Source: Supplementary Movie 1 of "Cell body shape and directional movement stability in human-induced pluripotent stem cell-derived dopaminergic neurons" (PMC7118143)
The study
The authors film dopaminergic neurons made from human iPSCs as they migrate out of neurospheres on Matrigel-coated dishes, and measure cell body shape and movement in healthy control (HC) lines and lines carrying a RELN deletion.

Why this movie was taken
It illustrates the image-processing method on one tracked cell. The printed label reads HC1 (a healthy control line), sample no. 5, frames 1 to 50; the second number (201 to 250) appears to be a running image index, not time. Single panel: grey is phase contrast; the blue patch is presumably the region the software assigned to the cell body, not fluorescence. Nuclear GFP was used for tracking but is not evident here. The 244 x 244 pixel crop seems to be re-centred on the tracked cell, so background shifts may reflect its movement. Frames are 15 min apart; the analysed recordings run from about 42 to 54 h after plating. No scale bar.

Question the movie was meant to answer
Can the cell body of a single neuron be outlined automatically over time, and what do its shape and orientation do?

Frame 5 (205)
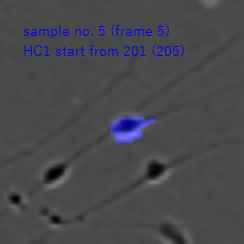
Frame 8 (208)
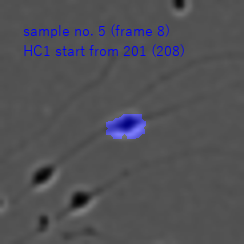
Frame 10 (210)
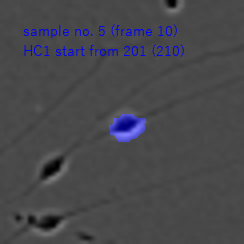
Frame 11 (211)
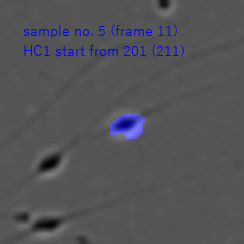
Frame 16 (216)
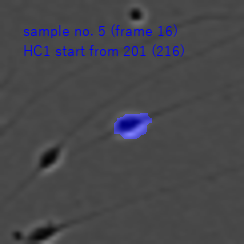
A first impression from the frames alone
A neuron reverses along its own track and changes shape with direction. Seen: the neuron travels toward the small bodies with a compact soma (frames 5-9), elongates at the turn (10-16), then returns along its formerly trailing process as an elongated soma with a tapered tail (17-24). Its former trailing process leads throughout the return. Inference: a bipolar neuron may keep both processes able to lead, with reversal only swapping the dominant pull. The turn also coincides with contact with the small bodies, so contact-induced reversal is possible. The background does not mention reversal in a healthy-control field, and reversals could reduce measured directional stability.

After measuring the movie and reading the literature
One healthy-control neuron turns round and travels back
One of four nerve cells followed in a healthy-control movie migrates one way, stops beside small bodies, then travels back well past where it started behind the process that had apparently been trailing it, on a line about one cell length from its first path.

What could not be tested comes first. The RELN-del movie could not be registered, so there is no repeat and no frequency comparison; nothing here tests the cause of the turn; and all of it rests on one neuron.

The movie is cropped around a tracked cell, so a neighbour's motion mixes with that cell's own. I registered the background; the summed shift matched an independent substrate speck within 1 px, and a rounded immobile body drifted only about 9 px over 29 frames.

In that frame one of four neurons followed reverses. It moves south-west by 78 px in frames 5-10, stays within about 15 px net in frames 10-15, and returns north-east by 148 px in frames 15-28, ending about 90 px beyond its frame-5 position. Its largest backward run is 76.6 px; the other three neurons show 8.2, 2.6 and 1.9 px. The track is continuous, so an identity swap fails, as does short recoil.

Two parts of the first description need correcting. The cell does not retrace its path: four of six inbound positions lie 19-23 px, about one soma length, from the return path. And although the soma is rounder on the way in (aspect ratio 1.57) than on the way back (2.66), it is still long (2.43) when nearly stationary later, so shape is not shown to follow direction.

A process lies ahead of the soma during the return. Before the turn it sat higher in the field; at x=200 it moves from y=141 to 152 to 170 in frames 8-10 and then stays at 173-176. The soma follows that new line. That it is one anchored process is probable but inferred. I first read the change as a sudden straightening at the halt; over an equal span the sag falls gradually (12.9, 9.4, 4.1, 2.9 px), and the non-reversing tracked cell gives 10-16 px in 5 of 24 frames, so that claim is withdrawn. Stretching by the moving soma would explain it as well.

The best account is polarity reversal in a bipolar neuron that reuses its rear process; small bodies beside it may be the trigger, untested.

The paper marks a reversal only in a RELN-del cell (Figs 3B, 4B) and describes healthy cells as steadily outward. One bystander does not contradict that population result. Polarity reversals are known in cultured interneurons, so this is a new case of a known kind.

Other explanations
(1) Contact with small bodies triggers the reversal (compatible with the main account): for, they are beside the soma when it halts; against, one event, no control collision, bodies may be debris; about 35%, untested. (2) Passive elastic recoil: for, the process straightens as the soma moves in, as a stretched tether would; against, return starts about 5 frames after the halt, lasts about 13 frames and goes about 90 px beyond the f5 position. Recoil to the f5 position alone cannot explain it; sustained shortening of an anchored process is not excluded; about 10%. (3) The soma attached to a different neurite: for, the line moves 141 to 170 px at x=200 in f8-10; against, it passes through 152 in f9 and the far part moves only about 10 px; about 20%. (4) Re-centring artefact: excluded by speck and immobile body. (5) A different neuron made the return: excluded by the continuous track.

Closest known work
Nearest: PMC4522564 (opened, passages): mouse MGE interneurons on N-cadherin, and some on mixed N-cadherin/laminin, show polarity reversals and backward-forward movements. Same: reversal of a migrating neuron in culture. Differs: cell type, species, substrate. Left as new: only one example in a human iPSC-derived dopaminergic-culture neuron of a healthy line, with a sideways shift of the rear process before the return. Others: PMC10695954 (opened, passages), polarity reversals by a new leading process from the soma/swelling, whereas here the old rear process seems reused. PMC7118143 (source, opened), reversal in a RELN-del cell. PMC6052151 (opened, passages), controls in this system migrate straight outward, RELN-del neurons wander; no control reversal in passages read. PMC6349407 (opened, passages), mouse dopaminergic neurons in slices, low directionality read as frequent direction changes. PMC7642122 (opened, passages), centrosome moves into the trailing process under JNK inhibition. PMC11412908 not opened.

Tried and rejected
Crop-motion artefact (rejected). Neuron swap (rejected). Return on the same path (rejected). Shape as readout of direction (not supported). Simple recoil as full account (rejected). Sudden straightening at the halt (my earlier reading; withdrawn, because equal-span sag falls gradually and the non-reversing control cell gives equally large values in 5 of 24 frames). Reversal count in the RELN-del movie (registration failed). Process trace beyond f12 (first script crashed; rerun to f22). No micrometre scale used.

